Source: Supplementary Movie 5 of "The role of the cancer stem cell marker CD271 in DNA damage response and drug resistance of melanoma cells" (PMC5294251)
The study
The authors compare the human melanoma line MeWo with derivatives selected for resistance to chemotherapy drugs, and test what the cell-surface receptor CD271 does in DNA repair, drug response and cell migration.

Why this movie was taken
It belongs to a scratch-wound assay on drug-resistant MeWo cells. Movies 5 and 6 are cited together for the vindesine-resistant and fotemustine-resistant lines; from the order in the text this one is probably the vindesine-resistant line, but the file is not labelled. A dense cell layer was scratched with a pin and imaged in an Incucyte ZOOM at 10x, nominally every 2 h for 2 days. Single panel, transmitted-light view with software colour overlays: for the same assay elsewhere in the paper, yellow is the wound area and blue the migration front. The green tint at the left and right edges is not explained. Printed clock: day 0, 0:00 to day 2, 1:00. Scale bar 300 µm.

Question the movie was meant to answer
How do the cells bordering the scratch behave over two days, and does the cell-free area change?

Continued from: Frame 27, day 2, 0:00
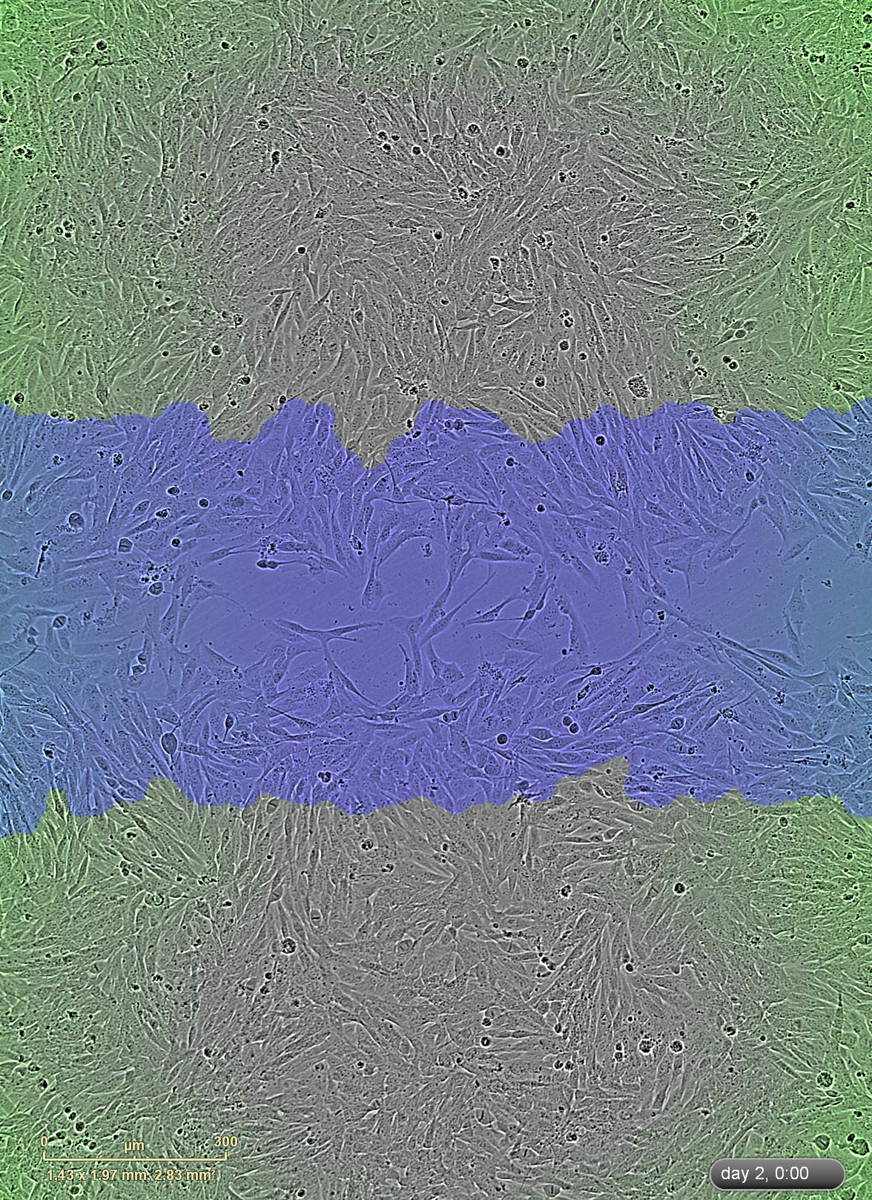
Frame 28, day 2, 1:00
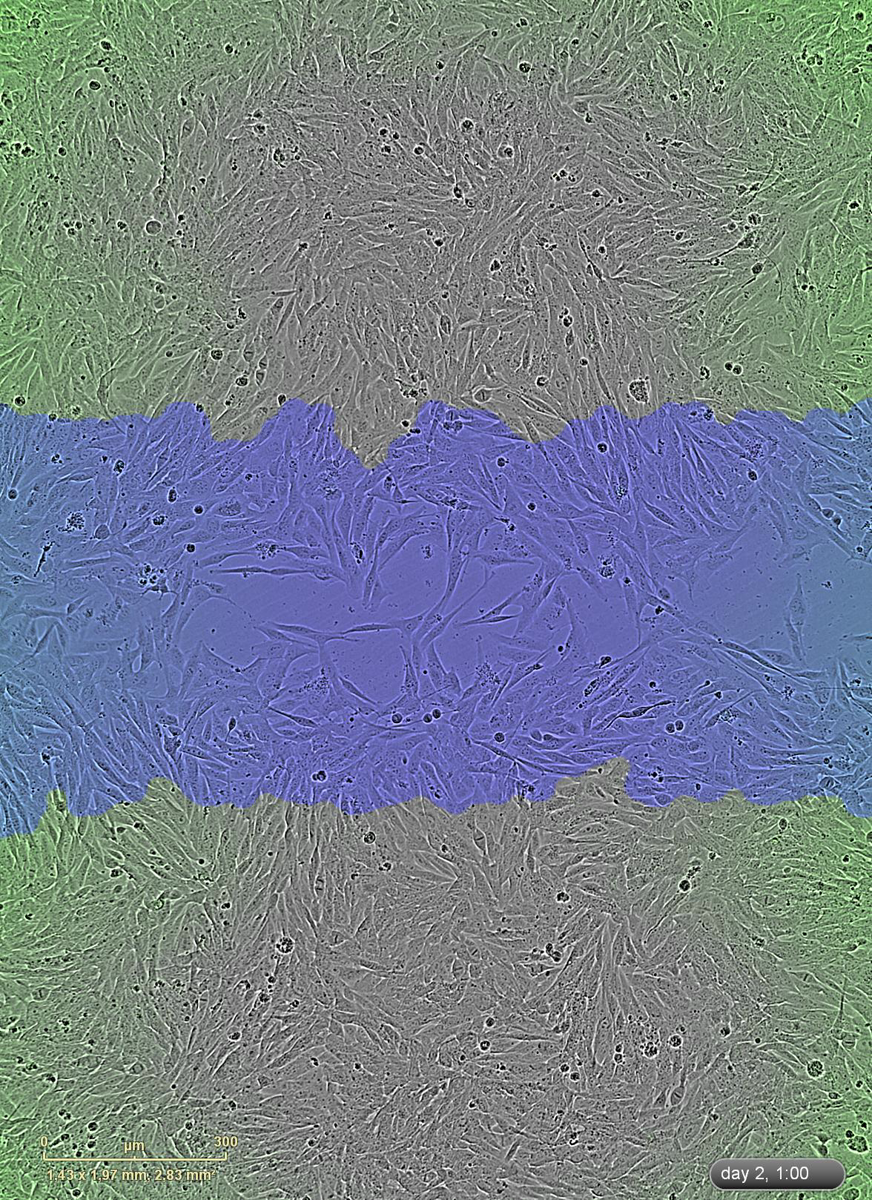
The wound ends bridged but not closed, while division keeps adding cells within the fronts. In the lower front, a cell that was splitting in two at 0:00, its chromosomes apparently already parted, is now two round daughters, and what looks like an earlier pair flattens as its daughters re-form adhesions. These cells sit behind the border, so division probably helps crowd it forward.

The sideways-reaching cell beside the lower notch now appears to connect with the central chain, closing the notch off from the pocket beyond it. It may have been two cells end to end, since a separate spindle now spans that last stretch. The older links persist, the two spindle cells in tandem in the right-hand pocket barely move, and the pockets shrink little.

Over two days, a gap of about 630 µm became several bare pockets through individual migration plus division. Cells just behind the upper border have come to lie weakly toward the wound, while deep cells have not, so the scratch orients only nearby cells. The software's zero wound area overstates closure, and without a labelled parental or CD271-altered comparison, the movie cannot attribute this behaviour to resistance or CD271.

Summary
Drug-selected melanoma cells refill a scratch by individual, weakly cohesive migration, with division adding cells. Border cells probably gain traction from actin protrusion and integrin adhesion, although no molecules are visible here. After the scratch, the sheet respreads within about an hour while parts of its borders briefly pull back. By 3 h the cells are spreading into the wound, and by 15:01 whole cell bodies occupy it. The gap narrows from about 630 µm to 430 µm at 15:01, 340 µm at 23:01 and 280 µm at day 1, 5:01, each front moving roughly 5-8 µm/h. One cell in the open divides around day 1, 0:00; the stationary mid-gap cell and leaders at the tips of both fronts probably do so too. Leaders then leave the fronts, and scouts, daughters and stranded cells populate the gap. From day 1, 15:01, leaders from opposite sides join, so by 21:01 the gap averages about 130 µm and is breaking into pockets. At day 2, 1:00 chains of slender cells span it, but bare substrate remains.

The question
The movie answers this partly. It clearly shows what border cells do: they spread, migrate inward, send out leaders and bridge (day 0, 15:01; day 1, 5:01 and 21:01). It also clearly shows that the cell-free area shrinks greatly, from a continuous band at 0:00 to pockets at day 2, 1:00. It does not show full closure. The overlay scores no wound from day 2, 0:00, yet pockets are visible beside the central bridge and near the right side. The share due to division remains unmeasured. In the companion Movie 6, the gap narrows by only about 335 µm over 47 h, against about 525 µm here, but that is one field each, the line is unlabelled and its starting layer was sparser. With no labelled parental or CD271-altered cells alongside, the movie cannot say whether resistance or CD271 causes this behaviour. In another melanoma strain, CD271 knock-down slowed scratch closure (PMC5574914), which makes the link plausible but not shown here.

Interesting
1. Cells divide in the open and at the leading tips, not only in the crowded sheet, so the gap is partly seeded from within. The mid-gap cell's daughters stayed apposed for hours, while another pair crawled 330 µm apart. Free space may favour division, or divisions may simply be easier to see there. Confidence is low, from a handful of cells. Compare mitotic rates at the tips and deep in the sheet with a cell-cycle reporter, and repeat with proliferation blocked.

2. One daughter crawled along the wound at about 20 µm/h on average, faster in some intervals and far faster than the fronts advance. Closure may therefore be limited by directional bias rather than motor capacity; consistent with this, only cells near the border turned weakly toward the wound. Confidence is moderate, from very few cells. Track labelled cells for speed and persistence, then perturb Rac or Cdc42.

3. Lone scouts touched other cells and left, whereas links between fronts persisted for hours. Weak adhesion could explain the departures, but so could contact inhibition of locomotion: migrating neural crest cells, which use N-cadherin, form transient contacts and move apart (PMC4552721). Lasting links may need several neighbours, or crowding may simply trap cells. Confidence is low to moderate. Image N-cadherin and Rac activity at contacts, and block N-cadherin.

